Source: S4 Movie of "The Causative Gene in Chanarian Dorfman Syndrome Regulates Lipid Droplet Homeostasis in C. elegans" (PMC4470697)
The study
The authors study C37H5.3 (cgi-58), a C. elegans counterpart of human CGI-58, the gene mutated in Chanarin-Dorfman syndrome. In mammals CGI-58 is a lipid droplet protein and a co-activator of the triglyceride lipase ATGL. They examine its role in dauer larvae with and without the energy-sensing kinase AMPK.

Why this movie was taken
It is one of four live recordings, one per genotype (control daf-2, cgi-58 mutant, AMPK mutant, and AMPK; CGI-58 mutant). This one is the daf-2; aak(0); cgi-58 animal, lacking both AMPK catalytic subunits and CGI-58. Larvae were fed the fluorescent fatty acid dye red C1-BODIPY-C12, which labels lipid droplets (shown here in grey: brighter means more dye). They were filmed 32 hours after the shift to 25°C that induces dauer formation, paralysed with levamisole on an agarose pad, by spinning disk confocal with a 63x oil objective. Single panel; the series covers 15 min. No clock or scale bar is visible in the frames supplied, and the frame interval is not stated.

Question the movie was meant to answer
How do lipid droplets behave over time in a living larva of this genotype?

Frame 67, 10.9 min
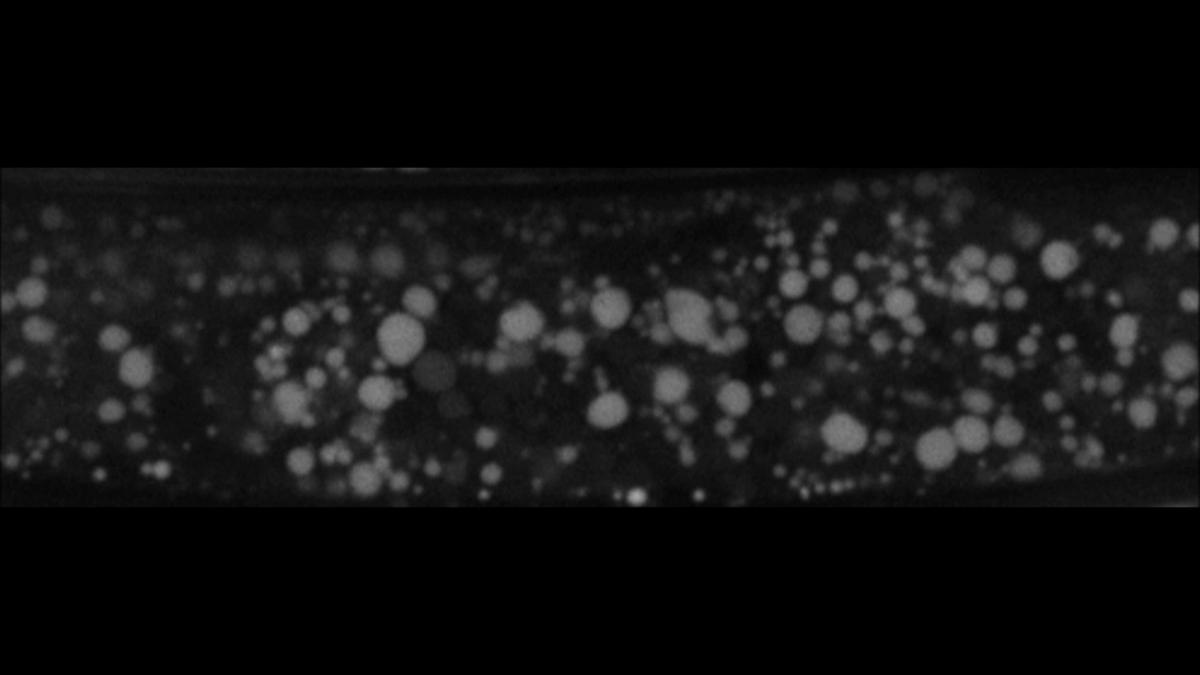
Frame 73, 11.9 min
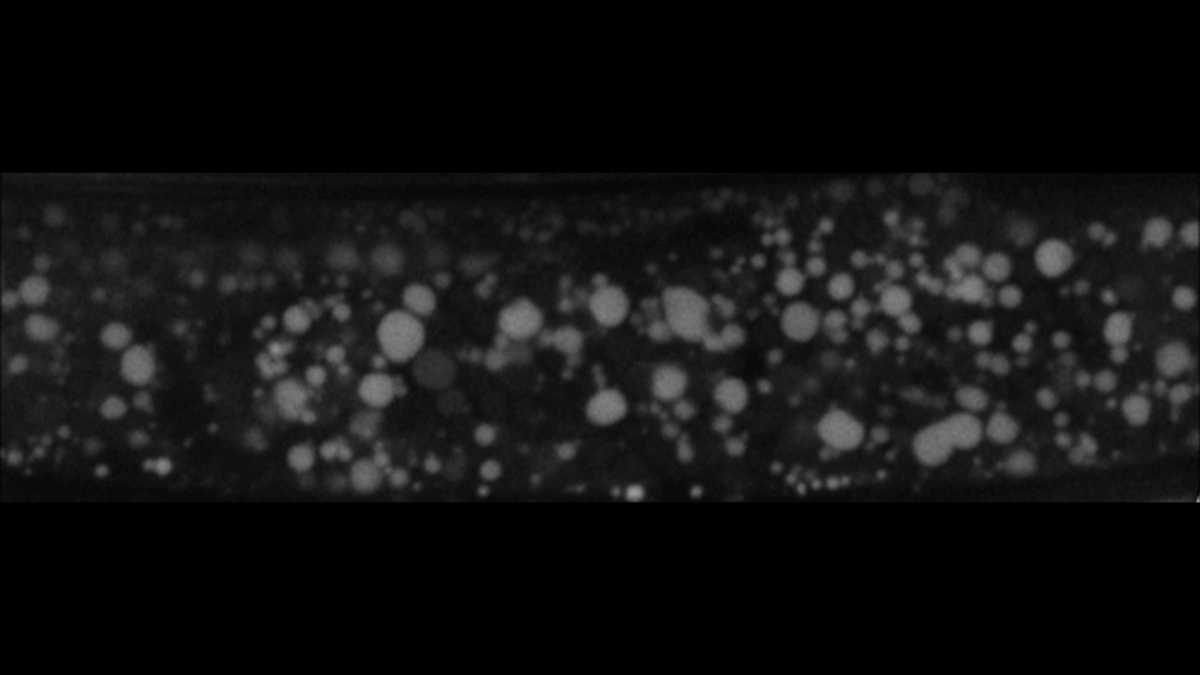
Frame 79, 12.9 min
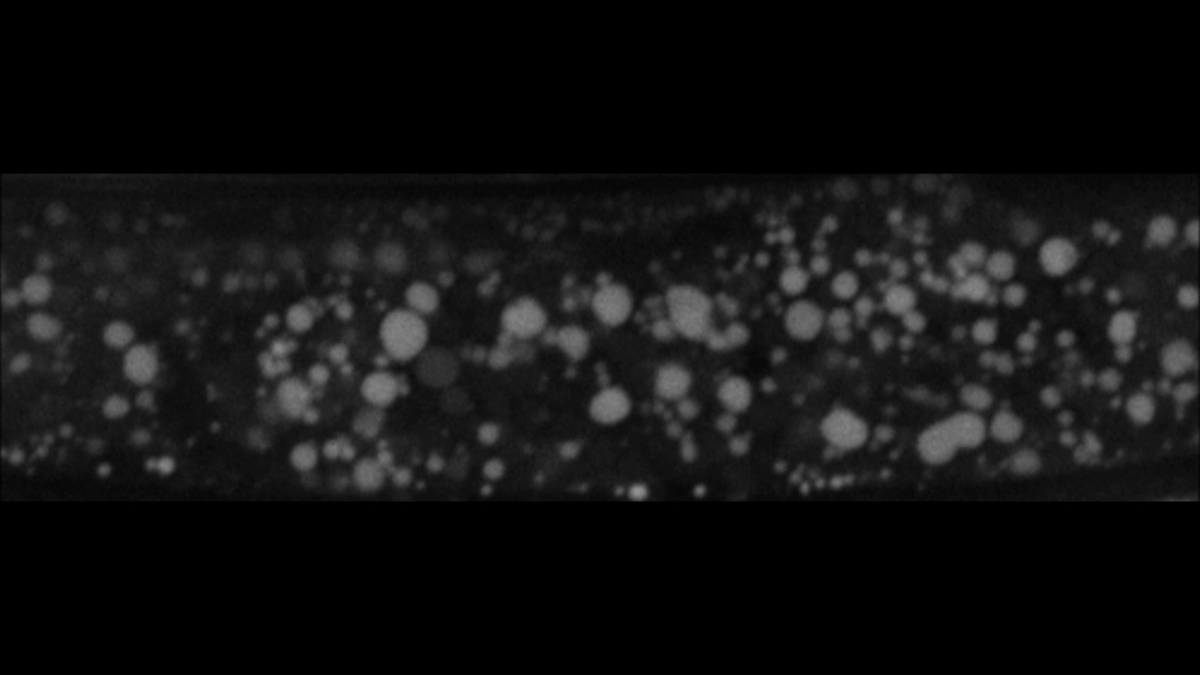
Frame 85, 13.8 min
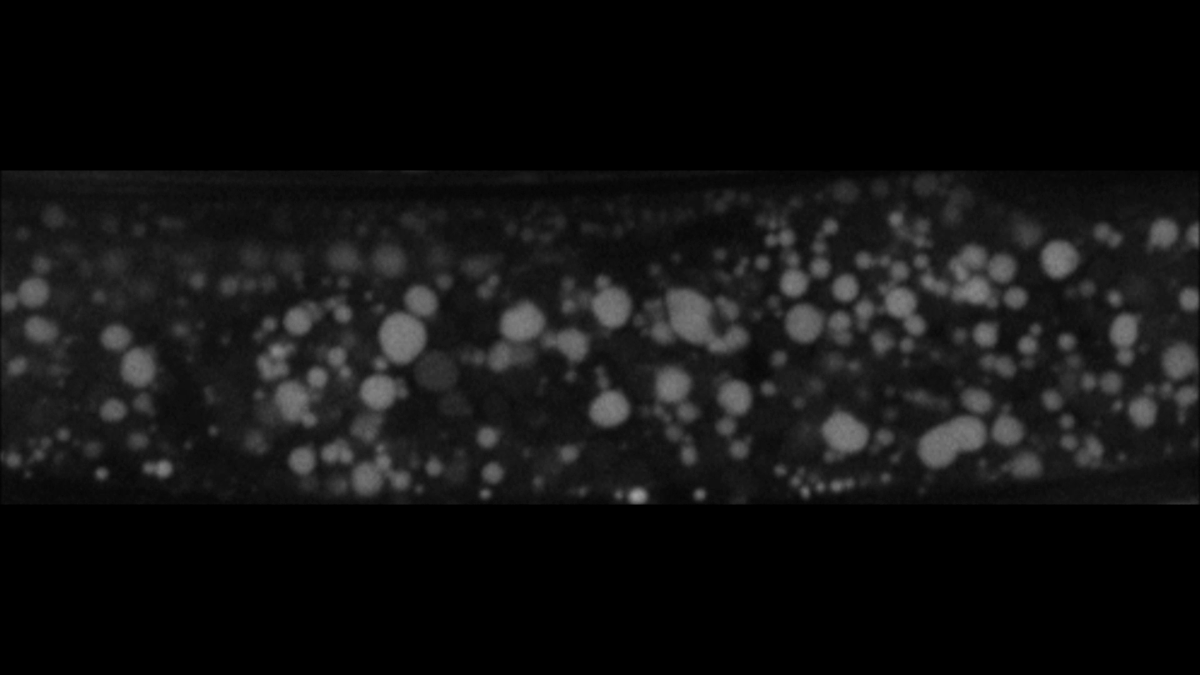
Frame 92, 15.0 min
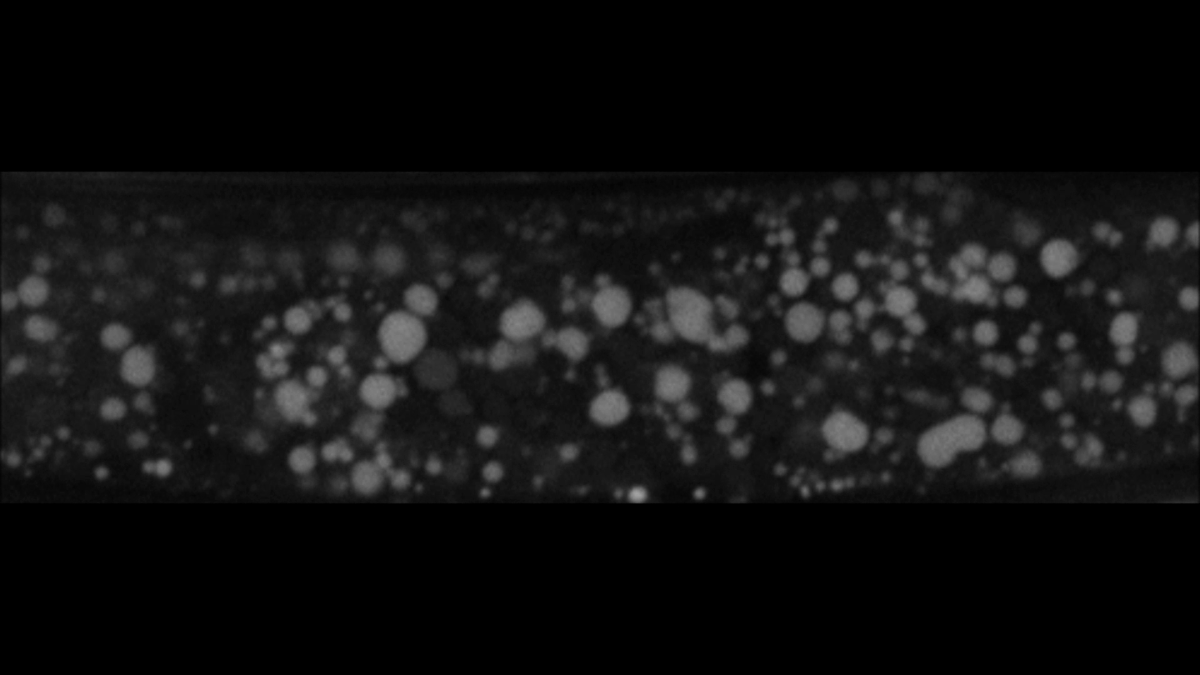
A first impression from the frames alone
Two large droplets join through a wide neck, then rounding nearly stops. The frames show two distinct spheres through about 11.5 min and one evenly bright, elongated body with a shallow waist by 11.9 min. It stays peanut-shaped, notched on one side, to 15.0 min. Two oil droplets with a wide open neck are expected to become one sphere in well under a minute. The earlier mid-body merger did become nearly round, so the arrest is local. Possible explanations, all inference: excess surfactant and coat protein giving very low tension, a gel-like or partly ordered core or shell, an ER or cytoskeletal cage, or a hemifused pair whose dividing film is too thin to resolve. If the arrest is real, the droplet surface is mechanically abnormal, not merely easier to breach. A similarly elongated product in the cgi-58 single mutant would fit a genotype effect.

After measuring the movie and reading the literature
Some merging fat droplets stall before becoming round
In two living worm larvae recorded as lacking CGI-58, three of five pairs of touching fat droplets that joined stayed sausage- or peanut-shaped until filming ended, while the other two became nearly round over several minutes.

What is missing comes first. These movies show one plane, with no coat marker, no bleaching of one half and no clear join in the control or AMPK movies. Continuity, mechanism and genotype effect are therefore untested.

When two oil droplets join through a wide opening, surface tension should pull them into a sphere almost at once (established knowledge). The movie holds 16 distinct pictures, about one per minute. Two large droplets touch for twelve pictures with a clear dip between them. In the thirteenth the dip is gone (0.97 of the ends), the neck has widened from about 18 to 28 pixels, and the pair is shorter. Neighbours do not change. Over the next three minutes the body only creeps: length-to-width ratio 1.98, 1.94, 1.92, 1.90. One flank is straight, the other notched. The reader's description holds, though the join is timed only to a one-minute gap and only four pictures follow it.

I found five clear joins in two animals. Three of five stalled: this pair and both joins in the cgi-58 movie, one falling from 1.73 to 1.52 over about 13 minutes, the other ending at 1.72-1.75. Two of five, both in the main movie, became nearly round, but over minutes: the mid-body pair went 1.37, 1.21, 1.17, 1.15 and ended at 1.13; the left pair is noisy. So the stall is neither local to one pair nor general. It does not simply follow size. Two of the three stalls were watched for only three minutes.

The link to genotype is weak. The movie labelled control has many lasting oval or lobed droplets: 24 of 45 large bodies exceed a ratio of 1.3, against 10 of 25 here, though that census includes touching pairs. The Fig 5A rows for control and double mutant also do not visibly match movies S1 and S4.

My best reading, at about even odds, is true joining followed by slow contraction. A hidden film or surrounding structures remain possible. Lobed bodies among isolated droplets in Fig 4D argue against a purely cellular cage.

The paper reports the joins as encounters; in the parts I read it does not describe failed rounding. I did not open S5, S7 or S8. The nearest paper I opened, PMC3009727, found that a quarter of drug-triggered fusions in fat cells round slowly, over up to 17.5 minutes. That range covers everything seen here. What is left as new is small: three of five joins stalling in two living worm larvae without added fusogenic drug.

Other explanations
1. Thin persistent film (flattened adhesion or hemifusion) too thin to resolve, about 25%. For: an unlabelled film would be invisible here; S2 B keeps a slight dip (0.93-0.98); PMC3009727 found 69.9% of apparent fusions were separate in unrendered planes. Against: axis shortening and, in the main pair, a straight flank with no cleft. Untested.
2. Outside confinement (neighbours, ER, cell border), about 20%. For: one-sided notches; in S2 B a third droplet sits in the notch; S1 has lasting ovals without an event. Against: nothing visible fills the notch of the main pair; isolated droplets are also non-round. An unlabelled structure is not excluded.
3. Focus change, out-of-plane overlap or file artefact, about 5%. Against: neighbours unchanged and the join persists in every later still. The unchanged summed signal does not discriminate, since overlap would conserve it too.
4. Gel-like or liquid-crystalline core: a subset of the best explanation, untested.
5. Levamisole, dye fatty acid or imaging light triggering the joins: concerns the cause of joining, not the shape; not excluded.

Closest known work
PMC3009727 (opened) is the nearest: drug-triggered droplet fusion in 3T3-L1 cells. Same: about a quarter of fusions are two-stage, surfaces joining within 10 s, then slow rounding over 10 s to 17.5 min; perilipin patches often fixed at the fusion site. Differs: mammalian cultured cells, fusogenic drugs, end state spherical, most round within 100 s. Its own criterion (irregular shape for no more than 2 min) would not count the stalled pairs here as fusion. Since 17.5 min exceeds every time window here, our stalls could be the slow tail of that known process. Left as new: only that it is seen in 3 of 5 joins in two living worm larvae without added fusogenic drug.
PMC4470697 (opened, source): same joins, no shape kinetics found.
Search abstracts only, not opened: PMC12692553 (barrier to monolayer fusion in artificial droplets); PMC5474033 and PMC11736840 (oil drops kept non-round by a protein film or jammed particles); PMC9938224 and PMC9607156 (supercooled or liquid-crystal sterol-ester cores); PMC9989828 (Cidec interfaces).

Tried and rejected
Drift: removed by registration, shifts up to about 7 px in the main movie. Repeated frames: found, only 16 stills. Bleaching and display changes: frame mean 16.7-18.0; summed signal of an unchanged droplet varies by about 10% between stills. Saturation: peak grey well below 255 in the main movie. First crop missed the pair. Simple threshold segmentation merged the third droplet at some levels, so a seeded watershed was used; the S2 A series at 0.45 leaked into a neighbour, so 0.55 is quoted.
Measurements against the reading: mid pair 1.13 and left pair about 1.03-1.06 at the end; AR of all stalled pairs still drifts down; S2 B dip 0.93 just after joining; the mid pair's smaller droplet was dimmer before joining, so that pair may be tilted in depth and its AR is not fully comparable; projected area fell about 5% (main row) and 8-9% (mid), which one plane cannot turn into volume. The census of non-round droplets gave AR above 1.3 in 10 of 25 bodies (main), 24 of 45 (S1, control), 17 of 36 (S2), 9 of 12 (S3) in the first stills; it includes touching pairs, so it gives no genotype rate, but it does not favour a cgi-58 effect.
Rejected: that the stall is local to one pair (S2 repeats it).

